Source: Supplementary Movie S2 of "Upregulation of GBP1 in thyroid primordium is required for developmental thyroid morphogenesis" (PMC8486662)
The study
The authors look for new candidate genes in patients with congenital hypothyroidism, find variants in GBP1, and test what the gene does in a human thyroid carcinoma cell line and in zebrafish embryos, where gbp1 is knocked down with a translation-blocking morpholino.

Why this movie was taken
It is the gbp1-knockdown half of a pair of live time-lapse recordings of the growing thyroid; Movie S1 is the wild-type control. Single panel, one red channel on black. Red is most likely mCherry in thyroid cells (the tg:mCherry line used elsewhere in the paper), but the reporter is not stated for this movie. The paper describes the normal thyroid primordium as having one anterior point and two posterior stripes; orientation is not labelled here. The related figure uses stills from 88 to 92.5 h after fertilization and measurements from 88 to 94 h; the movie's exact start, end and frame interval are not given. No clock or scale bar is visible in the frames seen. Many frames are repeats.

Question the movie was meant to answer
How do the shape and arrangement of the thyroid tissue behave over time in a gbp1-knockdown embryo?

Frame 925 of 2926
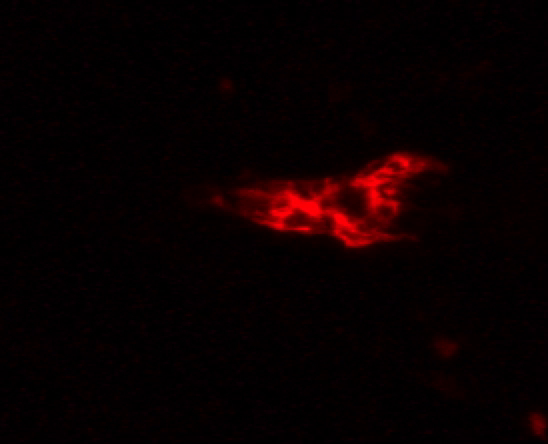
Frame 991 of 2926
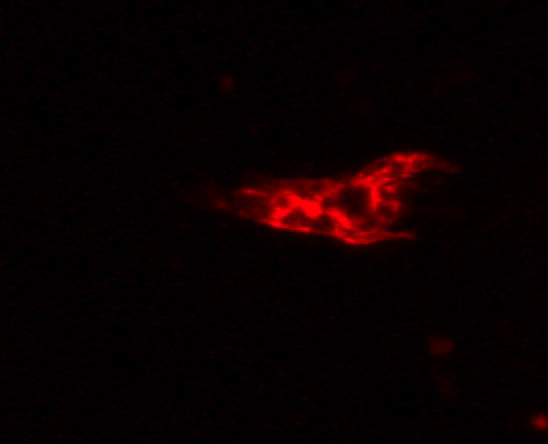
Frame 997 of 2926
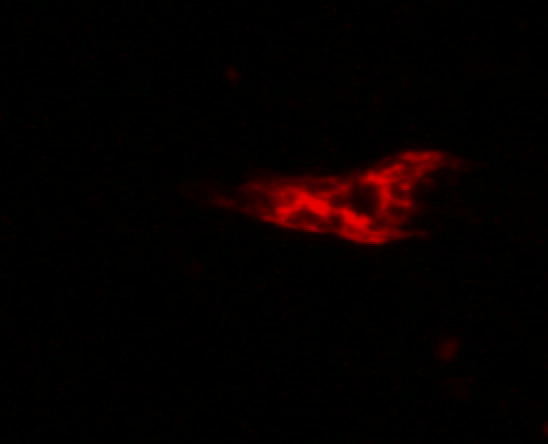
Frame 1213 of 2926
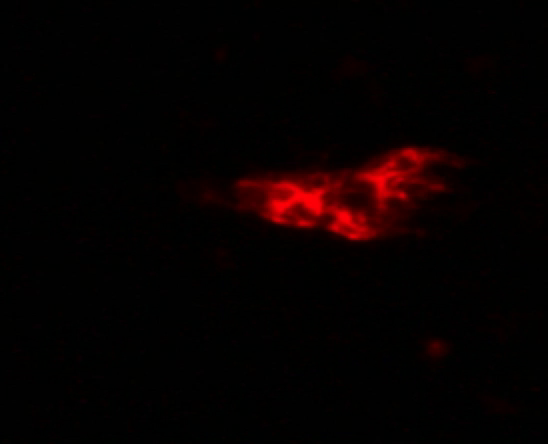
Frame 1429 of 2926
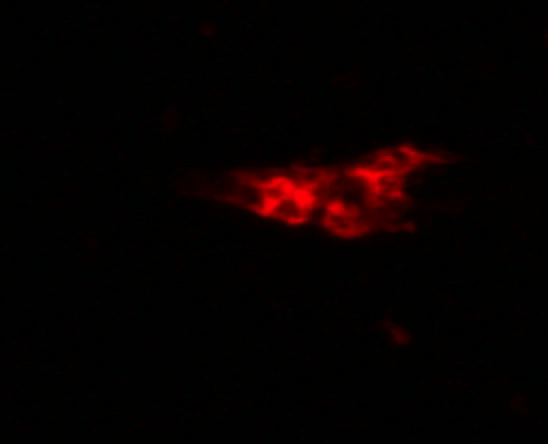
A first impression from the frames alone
The two-armed thyroid repacks into a blunt mass instead of spreading. Seen: both arms are distinct at 925. The longer arm's tapered tip is lost between about 1933 and 2255, and the shorter arm's extension also disappears. The arms end as one blunt, dense mass, while overall length changes little according to the notes. From the notes on Movie S1, the wild-type arms stay distinct and their outer parts form separate clusters. Inference: without gbp1, thyroid cells may keep too much adhesion or tension to disperse, which points to failed sorting rather than simple lack of growth. Delay, tilt, morpholino effects and the join near 996 remain possible.

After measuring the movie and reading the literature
Knockdown thyroid stays clumped instead of spreading out
In the one filmed zebrafish embryo with reduced gbp1, the growing thyroid loses its pointed rear arm and its notch flattens, while the one filmed control thyroid stretches into separate clusters; the source paper already reports this failure to separate.

During its fourth day the zebrafish thyroid changes from a forked bud into a midline string of clusters that become follicles. Cells must let go of one another. This movie follows one gbp1-knockdown embryo; Movie S1 follows one wild type. The cause cannot be tested here: there are no z-stacks, no adhesion or tension markers and no second knockdown movie.

What is seen is real but narrow: 1 of 1 knockdown movies goes blunt and 0 of 1 controls does. The longer arm stands 57 px beyond the notch at frame 981, 47 at 1651, 14 at 2201 and 6 at the end; stricter thresholds agree on the flat end. Area rises only 3% from frame 1001. The wild type lengthens 36% at the strict threshold, becomes less compact, and keeps separate rear clusters.

Several results go against the first reader's wording. Part of the tip's retreat is drift of the whole gland, 11 or 27 px depending on the landmark. After front-lobe correction the upper tip withdraws by 34 px from frame 1001 and partly recovers, while the lower arm has no net loss after 901. The upper arm had already retreated by 521 and re-extended by 911. The arms were bridged at the start, and a cleft behind the front lobe lasts to the end, so 'one mass' is too strong. Low-threshold length grows 11%. The control's lower arm also withdraws transiently, by up to 28 px, before ending longer. The join is a 9 px shift with a contrast change, and the shape matches across it. The last 190 or so frames are almost frozen.

The best explanation is failed dissociation. Its support comes from the paper's other embryos: raised beta-catenin/E-cadherin proximity and latrunculin B rescue, mRNA rescue and condensed glands with membrane-anchored beta-catenin. Delay, weak protrusion, tilt and increased cell death remain possible contributors.

The source paper states this finding and cites this movie: cells stick together without successful separation, with stills in Fig. 2k and a flat length-to-width curve in Fig. 2l. A later paper reports a comparable condensed gland with raised E-cadherin in hgfa and met mutants.

Little is left as new. An arm that extends and withdraws without releasing a cluster is not described in the passages read, but the control shows withdrawal too, so only the lack of net extension separates them, and the paper largely covers that.

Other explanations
(These may act together, so the figures need not sum to 100%.)
1. Developmental delay plus normal closing of the rear angle, about 30% as a contributor. For: in wild type the angle closes from about 90 degrees at 2 dpf to near 0 at 5 dpf, and the knockdown gland narrows from 95 to 81 px. Against: wild type elongates as it closes; morphants still have wide angles at 5 dpf and few follicles at 6 dpf.
2. Loss of protrusion or migration rather than excess adhesion, about 35% as a contributor. For: thin processes at frame 1 are lost; normal follicle formation starts with a protruding pseudofoot. Against: withdrawal also occurs in the control; the movie cannot separate adhesion from protrusion.
3. Tilt or focal drift, about 20%. For: width shrinks, the gland drifts, faint tips fade. Against: internal outlines stay sharp. Not testable without z-stacks.
4. Splice artefact, under 5%: shape is continuous after registration and blunting comes later.
5. Cell death or morpholino toxicity, about 15%. For: TUNEL rises. Against: projected area does not fall, mRNA rescue works.

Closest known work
PMC8486662 (source, opened): nearest; same embryo and same conclusion of failed separation. Left over: only the arm-tip dynamics.
PMC11009301 (opened, passages): hgfa/met mutants imaged live from 56 to 72 hpf fail to elongate caudally and form a condensed gland with raised E-cadherin, partly rescued by Snail or cytochalasin B. Same: compact gland tied to adhesion. Differs: gene, earlier stage.
PMC10700497 (opened, passages): normal thyrocytes put out a pseudofoot, then migrate and form follicles over 7-8 h, with lower E-cadherin in extending cells. Same: protrusion then separation as the normal route. Differs: not gbp1; no withdrawal found in the passages read.
PMC13554297 (opened, passages): in Xenopus, inhibiting E-cadherin helps follicle formation. Same rule; different animal and trigger.

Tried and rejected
Splice as cause: rejected. Pure tip retraction: rejected, since drift and notch filling contribute, and the lower arm has no net loss after 901. Complete merging: rejected, a cleft persists. Withdrawal as knockdown-specific: rejected, as the control's lower arm does it too. Cleft-depth ratio: too noisy (0.40-0.79), no trend claimed. The two drift landmarks disagree (27 against about 11 px), so no exact corrected retreat is claimed. Control upper-arm trace: discarded, mask jumps. Late frames: nearly frozen after ~2740. One script failed and was rewritten.

